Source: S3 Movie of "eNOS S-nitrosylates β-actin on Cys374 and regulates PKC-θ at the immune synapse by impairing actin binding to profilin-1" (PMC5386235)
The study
The authors use human CH7C17 Jurkat T cells to ask whether nitric oxide made by the enzyme eNOS affects actin and signalling molecules at the immune synapse, the contact a T cell forms with an antigen-presenting cell. Here that cell is replaced by glass coated with anti-CD3 antibody, which triggers the T cell receptor.

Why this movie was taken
It compares actin in two cell lines. Left ("eNOS WT"): a T cell stably expressing eNOS-GFP. Right ("eNOS G2A"): a T cell expressing an inactive, cytoplasmic eNOS mutant, the control. Both carry mCherry-β-actin from a low-copy plasmid, shown in greyscale; brighter means more labelled actin near the glass. GFP is not shown. Imaging is TIRF, which lights only a thin layer (about 90 nm) at the glass. One frame per 410 ms; printed clocks run from 0 to 286.18 s. Scale bar 10 µm.

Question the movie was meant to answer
How is β-actin arranged and how does it move in the part of the cell touching the glass, and does this differ between the two cells?

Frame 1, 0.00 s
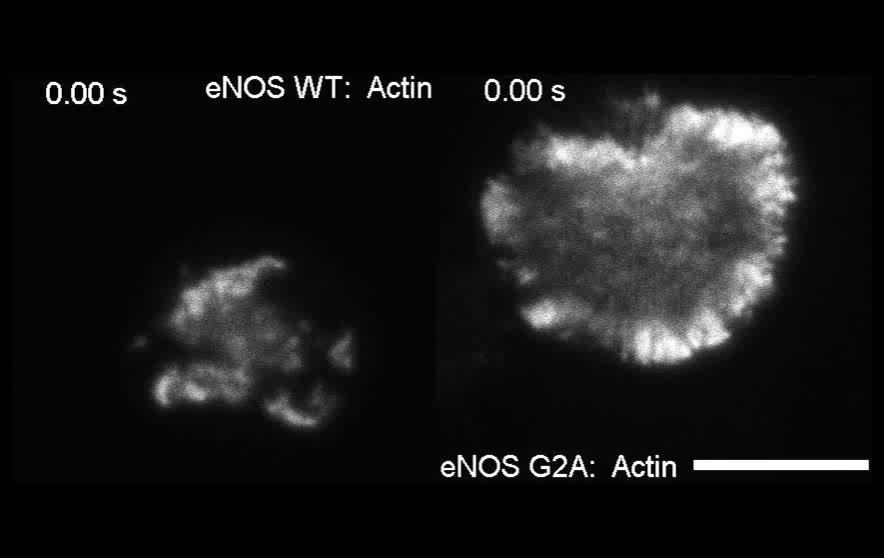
When anti-CD3 engages its T cell receptors, a Jurkat cell treats the coated glass as an antigen-presenting cell and spreads on it. In T cells generally, receptor signalling through LAT, SLP-76, Vav and WAVE2 drives Arp2/3 to build branched actin at the rim. Polymerisation there pushes the membrane outward while the network flows inward, carrying receptor microclusters toward an actin-poor centre. eNOS could act on this machinery through nitric oxide, for instance by nitrosylating β-actin; the G2A mutant cannot be myristoylated, so it stays off membranes and serves as the control.

The G2A cell has already spread about 18 µm across and holds a mature-looking contact: dense mCherry-actin forms a nearly continuous, scalloped rim, with short radial spikes suggesting bundled filaments within lamellipodia, around a dimmer, mottled interior. One notch interrupts its outline.

The eNOS WT cell touches over only about 10–12 µm, and its actin sits in separate arcs and patches at the edge, with gaps between them and a faint central mesh. It may adhere only in places, since actin lifted beyond about 90 nm goes dark. One frame cannot tell whether this cell is impaired, landed later or is retracting, and each line is represented by one cell.

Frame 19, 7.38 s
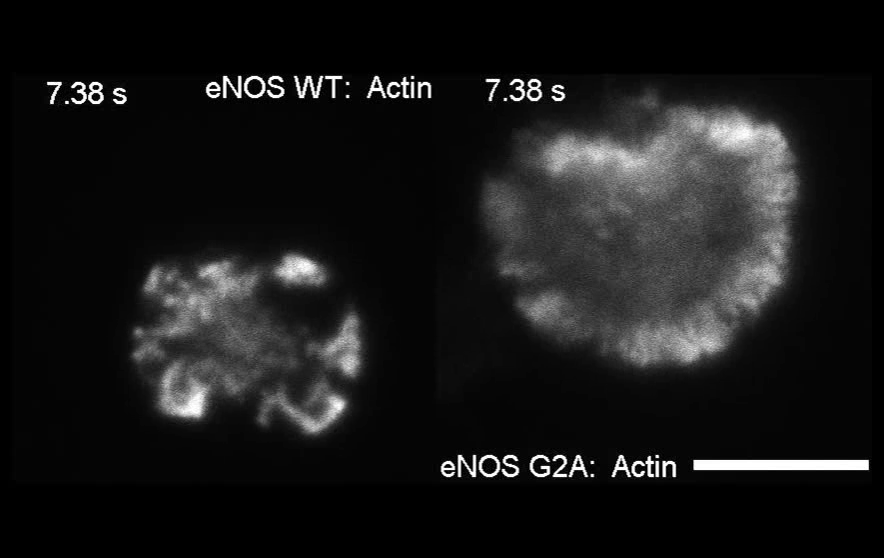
The eNOS WT cell is still spreading on the anti-CD3, which argues against the retraction raised earlier. Over 7 s its actin patches enlarge and brighten at the margin. Fresh patches appear on its upper-left flank, the right-hand wedge grows, and the end of the upper arc separates into a dense patch about 3 µm long. The lower arcs creep outward at roughly 0.1–0.2 µm/s, while actin just inside the lower-left arc thins.

This probably reflects Arp2/3-driven polymerisation in local bursts, with older network behind the edge disassembling. Dark gaps between these patches and the central mesh could be actin-poor, or membrane arched above the evanescent field. Patchy protrusion is also plausible for a young contact, so it cannot yet be attributed to eNOS.

The G2A cell keeps its size and notched outline, so its contact is nearly steady. Its spikes soften across the whole cell abruptly after 4.92 s, which fits focus loss rather than actin disassembly.

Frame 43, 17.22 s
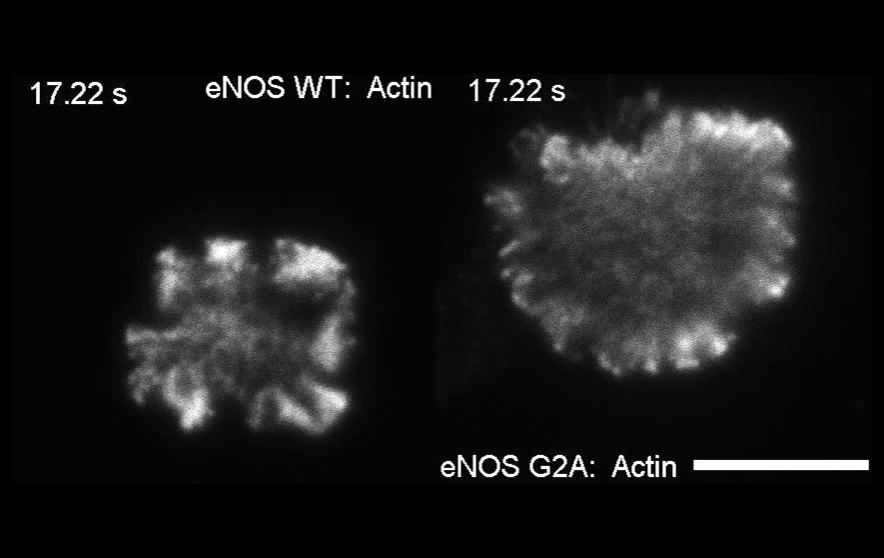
The eNOS WT cell is widening its contact by starting new actin assembly at separate sites, while network built earlier flows inward. At the upper margin, a small spot appears ahead of the existing mesh by 9 s and grows into a dense block about 2 µm wide, while the neighbouring patch spreads from roughly 3 to 4 µm and sends its edge outward at about 0.1 µm/s. Local Arp2/3 nucleation probably drives this. Retrograde flow shows directly elsewhere: patches on the upper-left flank drift inward at about 0.05–0.08 µm/s as the mesh thins. The right-hand wedge stops advancing and also moves inward, at about 0.05 µm/s, although a thin strand now reaches from it toward the upper patch.

The G2A cell's spikes sharpen again by 9–11 s, supporting focus loss as the cause of the earlier softening. Its contact is less steady than I suggested: the dense rim breaks into separate spikes and foci, and the lower-right edge indents between them. Lamellipodial actin is probably disassembling or lifting there. Sharper focus exaggerates the gaps but wouldn't move the edge.

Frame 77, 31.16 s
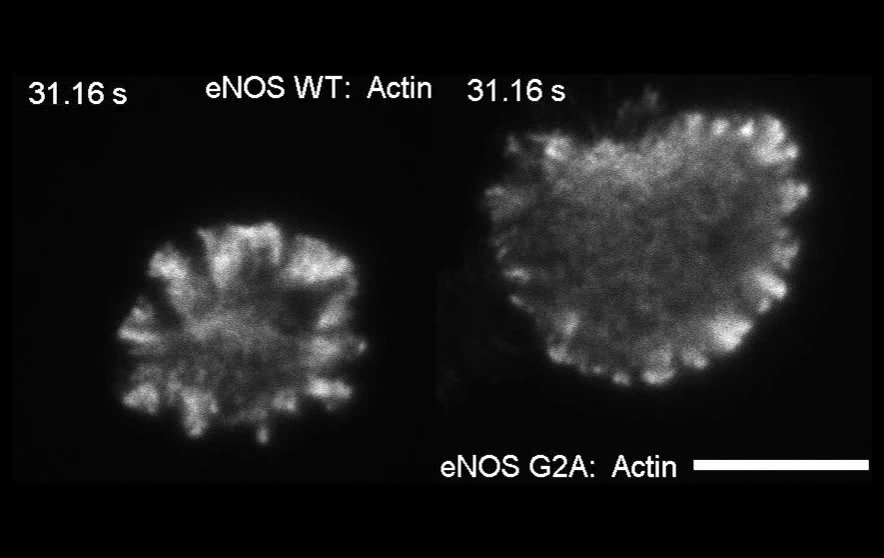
The eNOS WT cell keeps enlarging its contact, now partly by bridging neighbouring protrusions. New actin fills the gap between the two upper patches by about 24 s and then forms an arch, leaving a dark zone behind it, while the margin there moves out by nearly 1 µm in 14 s. The brightest part of the older upper patch stays put or drifts slightly inward, so assembly is probably concentrated at the leading membrane, with network left behind. Retrograde flow is plain at lower right, where the V-shaped arc splits into separate foci and its actin moves inward at about 0.06–0.1 µm/s. The right-hand wedge divides while still drifting inward. Tapering spokes from the upper patches toward the central mesh fit the same flow.

The G2A cell is also remodelling. Its upper-right rim separates into foci and its right side advances locally, while a bright lower-right patch spreads into the earlier indentation, so retraction there was temporary. Both cells thus protrude in patches, making patchiness alone a weak sign of an eNOS effect; the clearer difference is still contact size.

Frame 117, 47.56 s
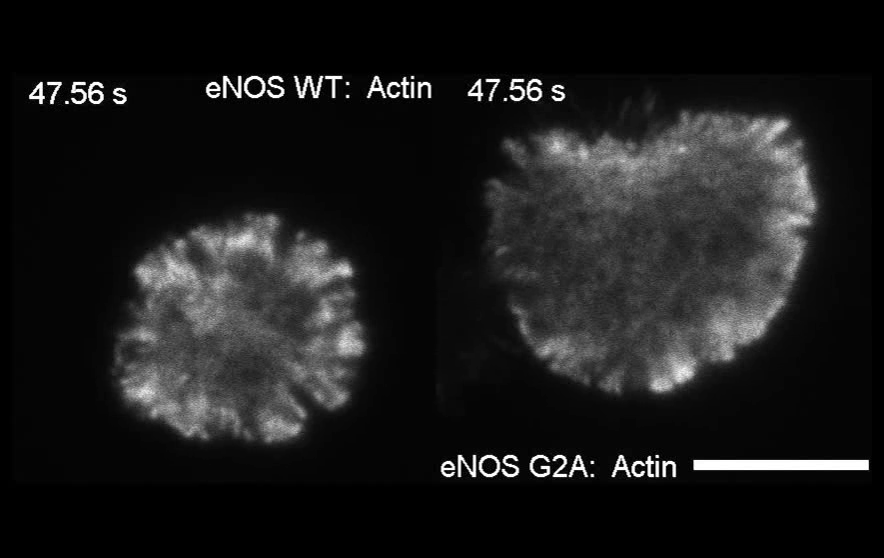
The eNOS WT cell is now mostly filling in its margin rather than widening: its contact stays about 14 µm across, moving out by about half a micron at the top. The separate patches join into a nearly complete scalloped ring. An isolated spike on the lower edge broadens into a block from about 39 s, the lower-left patches merge, and new actin closes the mouth of the upper-left gap, enclosing a dark pocket that then shrinks. Arp2/3 assembly probably spreads sideways along the membrane here, although membrane settling onto the glass would look similar. Behind the ring, the lower centre becomes a dim area, perhaps the start of an actin-poor centre. A deep cleft persists at lower right.

In the G2A cell, the separated right-hand foci rejoin into a broad band, with the edge advancing about 0.4 µm, while the left flank stays sparse. The notch remains.

The two actin patterns are converging, so the WT cell's early patchiness probably partly reflected a younger contact.

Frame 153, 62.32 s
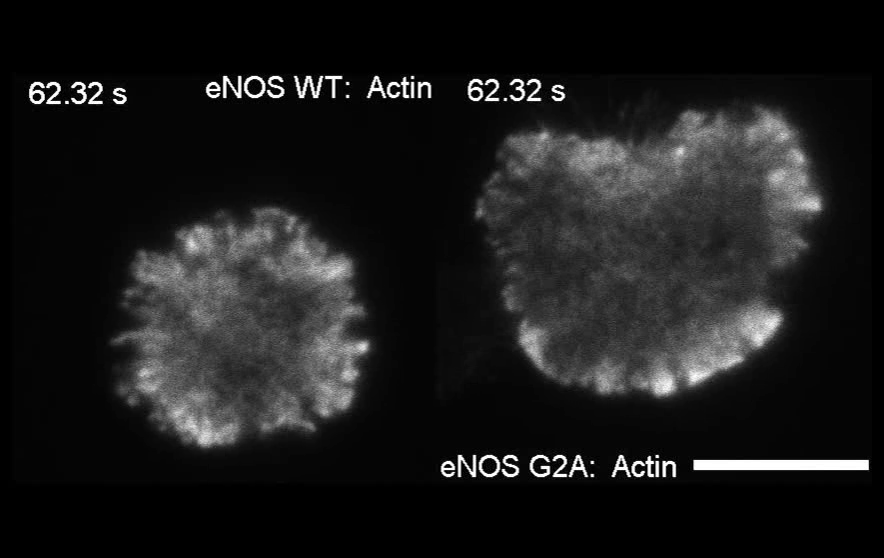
The G2A cell is breaking up its peripheral actin again, with assembly and loss side by side. On its right flank, the rim between two dense regions thins first, from about 50 s. A gap opens by 57 s, and the edge then draws in by roughly 1-1.5 µm, so local network disassembly probably precedes retraction, though membrane lifting off the glass could contribute. Meanwhile the lower-right patch thickens inward and brightens while its edge barely moves, as expected if polymerisation is balanced by rearward flow. A lower-left patch also builds, and the upper-left flank advances about 0.5 µm.

The eNOS WT cell stays about 14 µm across and evens out its ring. Its lower-right cleft narrows and fills by about 60 s, while the adjacent lower block shrinks to a thin strand; the left flank extends fine, probably bundled, spikes. Its dim lower centre is not clearing further.

The convergence I described was therefore transient: the G2A rim is now the more interrupted one.

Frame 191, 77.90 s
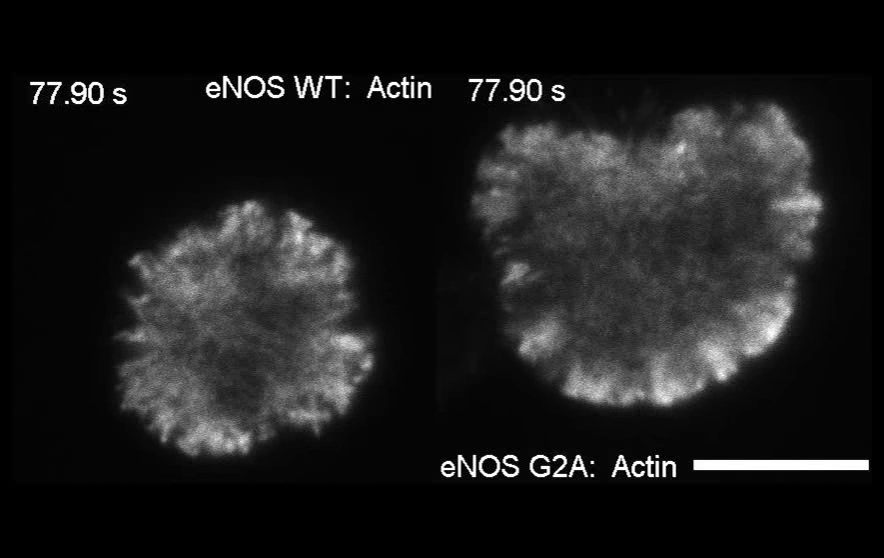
The G2A cell re-extends where it had just retracted. A faint focus appears in its right-hand gap by about 67 s, and dim actin then reconnects the rim, while the lower-right edge advances roughly 0.5–1 µm. Polymerisation there now outpaces rearward flow, reversing the balance I inferred earlier. From about 72–75 s this broad band divides into radial wedges, probably as uneven assembly and bundling reorganise the lamellipodial network. On the right flank, an edge spot lengthens inward into a bar about 2 µm long, as expected if filaments built at the membrane are carried back by flow. Meanwhile the lower-left patch loses its outer actin and the margin beside it indents.

The eNOS WT cell resumes slow spreading, gaining about 1 µm between its top and bottom edges, and its right-hand spikes thicken into a block. Its lower centre now darkens, so clearing had only paused; central network is probably disassembling or moving outside the TIRF layer.

Both cells still cycle between local protrusion and loss.

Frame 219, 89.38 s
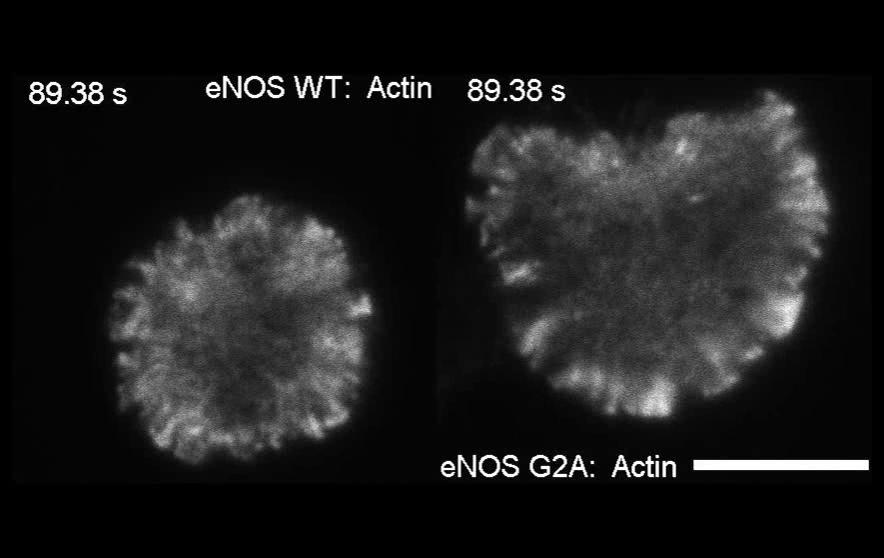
The G2A cell is still spreading while it rebuilds its rim piece by piece, so calling its contact nearly steady was wrong: it now spans about 20 µm, up from roughly 18 µm at the start. In the right-flank gap, a small edge focus becomes distinct by about 82 s and lengthens into a spike, and others fill in beside it. This is probably fresh local polymerisation followed by bundling. Nearby, one radial wedge narrows into a dense bar, then dims by 89 s, leaving thin actin at the edge. The bar's inner end stays put while actin within it drifts inward at about 0.06 µm/s, so flow probably feeds the bar and disassembly consumes it from its inner end. A short streak, perhaps a bundle, also appears in the interior below the notch.

The eNOS WT cell gains about 0.8 µm from top to bottom, reaching about 15 µm. Its right-hand block retreats about 0.5 µm while a focus just above it grows into a new protrusion, and the lower-right margin fills out. Its dim centre persists without clearly emptying.

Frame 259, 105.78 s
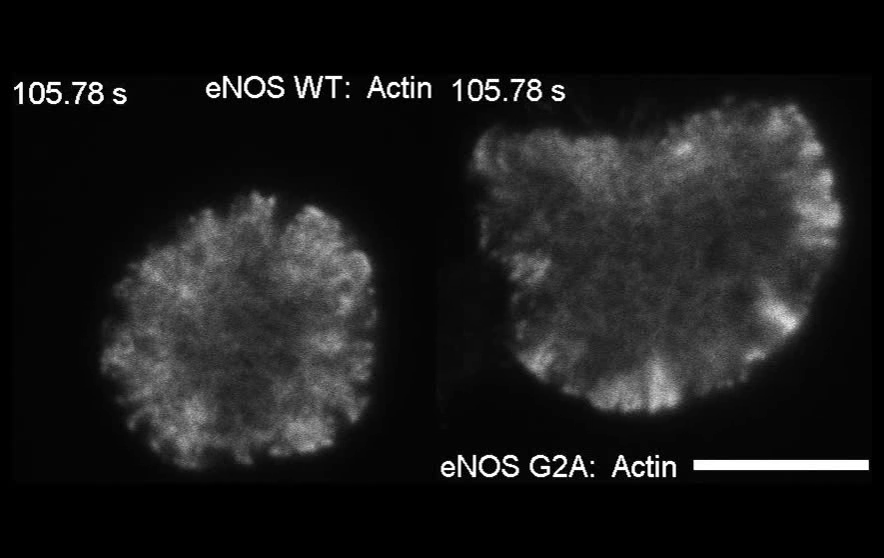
The eNOS WT cell again shows retrograde flow, now on its right flank, with new actin assembling outside network that moves inward. A spot appears above the earlier focus at about 92 s, joins it by 98 s, and rounds into a smooth-edged lobe. The older focus meanwhile dims and drifts inward by nearly 1 µm, about 0.06 µm/s. The block below drifts similarly as actin reappears outside it, so the block's earlier "retreat" was probably flow rather than loss of contact. Clefts deepen beside this flank's lobes at the top and lower right, yet the contact still widens to nearly 16 µm.

The G2A cell shifts more than it spreads. Its right edge gains about 0.7 µm as wedges consolidate into a dense block, while the left-flank patch disperses and its margin draws in. The bottom wedges merge into a fan with an inward streak, probably bundled filaments. The short interior streak disappears, so that structure was transient.

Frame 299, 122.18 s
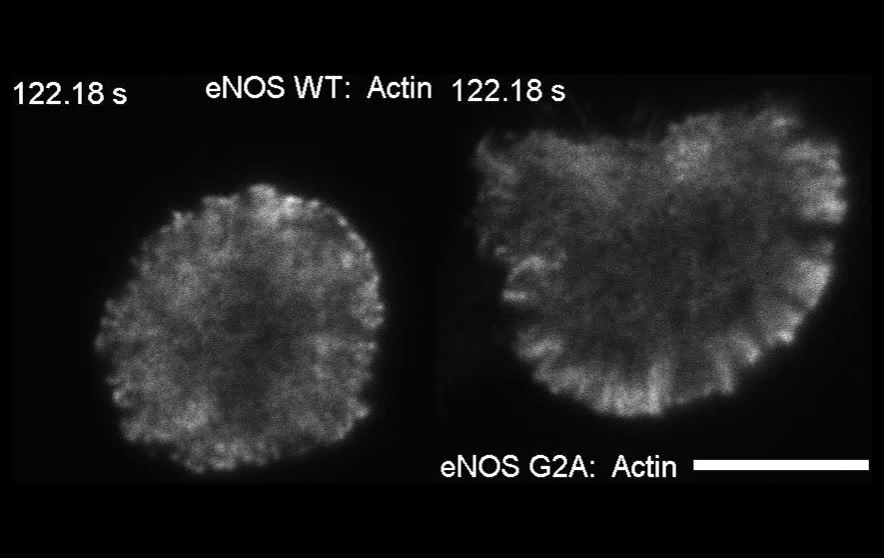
The eNOS WT cell is closing the gaps between its protrusions and rounding its contact. The deep upper cleft starts to close with a spot at its mouth at about 113 s and is bridged by about 115–116 s, leaving a dim pocket behind the new edge band. A fine actin band also lines the upper-right edge of the neighbouring lobe from about 110 s, with dimmer network behind it. On the lower margin, a thin strip at 114 s thickens into a patch. Arp2/3 assembly beneath the membrane probably bridges these gaps, leaving an even, finely toothed rim. The contact gains about 0.6–0.8 µm, reaching roughly 16.5 µm, so the clefts I described deepening were temporary.

The G2A cell stays about the same size but relocates its assembly. Its lower-right block narrows and dims with its inner end nearly fixed, while foci in the adjacent gap join along the edge by 116 s, enclose a dark pocket, then thicken inward and fill it by 122 s. This suggests assembly at the membrane feeding rearward flow. Just above, a narrow slit from 111 s widens into a cleft about 1 µm wide, probably through local disassembly or lifting. On the left flank, the dispersed patch reforms as an arch.

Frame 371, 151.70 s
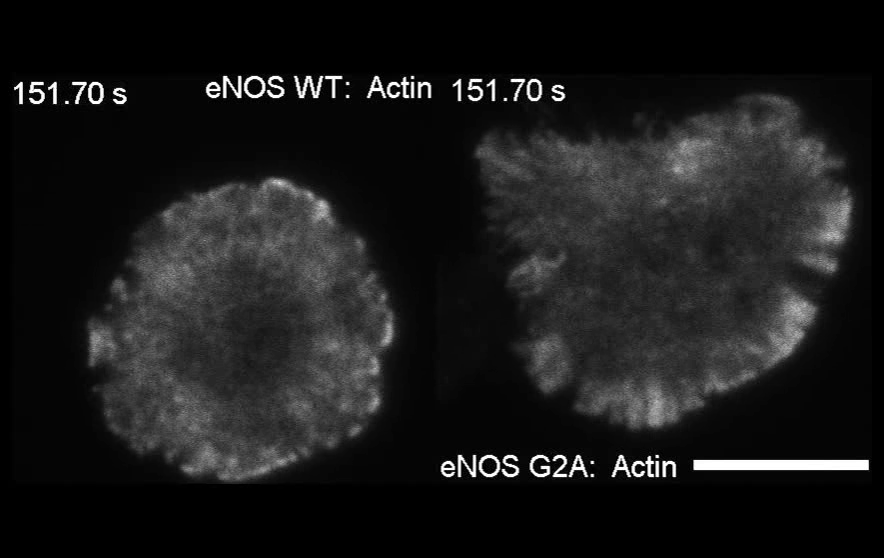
The eNOS WT cell is settling into a more concentric contact, with a dim actin centre surrounded by a broad mesh. The centre, earlier a diffuse area low in the contact, becomes rounder and better defined from about 137-142 s, as expected if central network disassembles while the rim keeps assembling; lifting out of the TIRF layer could add to this. The contact gains nearly 1 µm, to about 17 µm. Thin, smooth actin bands now line stretches of the upper and lower edges, probably fresh lamellipodial network, while a left-flank protrusion forms a dense patch beside a cleft.

The G2A cell closes its right-flank cleft: a thin edge band bridges it by 127-132 s, then actin fills it by 142 s. By 147 s another gap opens nearly 2 µm farther down the rim and widens, so breaks here do not mark a fixed weak site. The neighbouring lower indentation is bridged by a similar band, and the bottom edge and upper-right lobe advance. Bridging from the membrane thus occurs in both cells.

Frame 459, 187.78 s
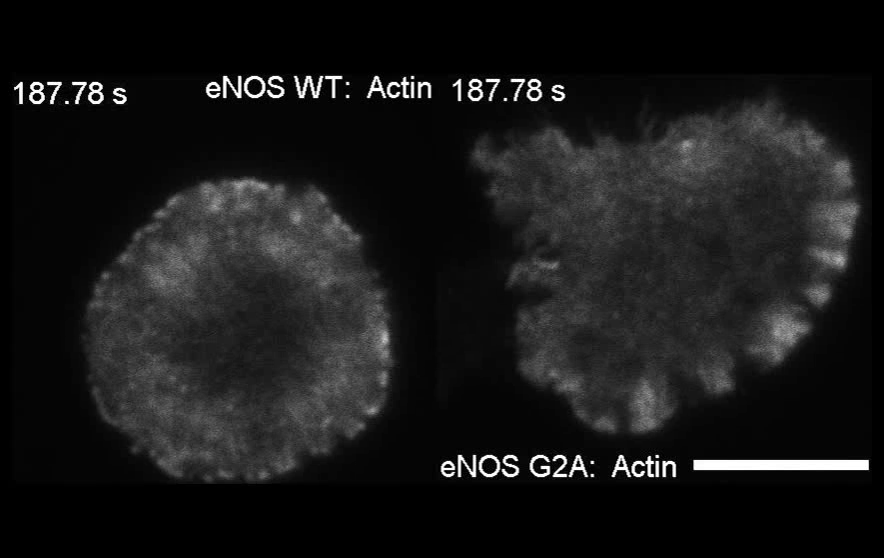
The eNOS WT cell has probably stopped spreading, with rim assembly now balanced by inward flow and disassembly. Its contact holds near 17–18 µm, ending the steady gains seen until now, although its lower margin now lies at the edge of the image. The visible margin still moves: the left flank fills its cleft and bulges by roughly 0.7 µm around 164–175 s, then draws back. The thin bands and dense left patch give way to small foci spaced around a rounded edge. Meanwhile the dim centre widens by roughly 1 µm inside a broad mesh ring. In Jurkat synapses generally, rearward flow slows toward such an actin-depleted zone (PMC4956410), so the WT contact looks concentric and mature.

The G2A cell instead divides its lower-right rim into discrete wedges. The thin actin linking them fades from about 157 s and the edge then indents between them, while the wedges persist, so loss is local. Its right-flank gap fills by 164–170 s, then reopens nearby by 182 s. The left flank also frays and draws in, even as the right edge gains about 0.4 µm. Its interior becomes more even in brightness, not clearer.

The two cells now differ mainly in rim organisation and centre clearing, less in size.

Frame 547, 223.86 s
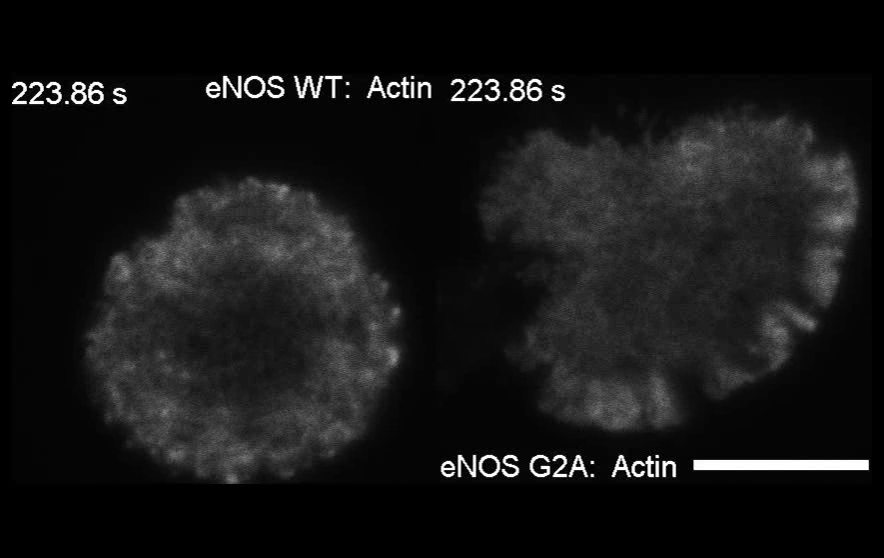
The eNOS WT cell keeps turning over its rim while its dim actin centre widens by a further micron or more at constant contact size. Thin actin bands return along its upper and upper-right edges at 193 s. The upper one thickens inward into a patch by 200 s, then both give way to foci and diffuse mesh by 206 s, probably a pulse of membrane-proximal assembly followed by inward flow and disassembly. Similar upper-right foci at 211 s blend into the mesh soon after. By about 206 s the upper-left margin has drawn in by roughly 1 µm, while the right margin gains about half a micron. These local shifts offset each other, so spreading has indeed stopped, though the smooth outline was transient. Central network is probably disassembling, or lifting out of the TIRF layer.

The G2A cell fuses its lower-right wedges along the edge by 200 s, then reopens a gap beside the bottom block from about 206 s. The neighbouring dense patch splits into short bars by 218 s, perhaps bundled filaments. Its left flank loses the actin streaks and withdraws, deepening a side cleft, probably through network loss or lifting. The interior still lacks the WT cell's distinct dim centre.

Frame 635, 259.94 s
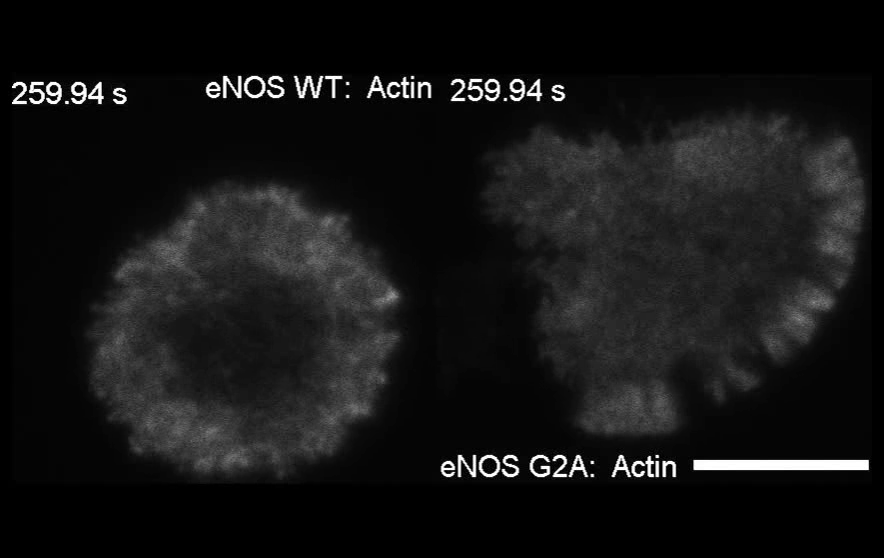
The eNOS WT cell is consolidating a ring-shaped actin contact. Its dim centre keeps widening, gradually and by roughly another 0.6–1 µm, and gains a clearer border, while the surrounding mesh persists. Most of that gain comes before about 248 s. Central network is probably disassembling or lifting out of the TIRF layer; bleaching alone would not sharpen that border. The rim still pulses: a right-margin focus at 230 s swells into a lobe by 242 s, then merges into the mesh by 248 s, and a new focus appears nearby at 260 s. The width holds near 17–18 µm.

The G2A cell becomes more lopsided. Its lower-left margin withdraws by about 1.5 µm and the bottom block loses its left side, so the side cleft flattens because the cell margin below it retracts, not because it fills. At lower right, the bar disappears by 236 s, a broad patch splits into wedges by 242 s, and these join their neighbour by 254 s. A faint bridge to the bottom block at 236 s fails, and that gap widens as the adjacent wedge fragments. Assembly is probably favoured on the right flank, which gains roughly 0.3–0.5 µm.

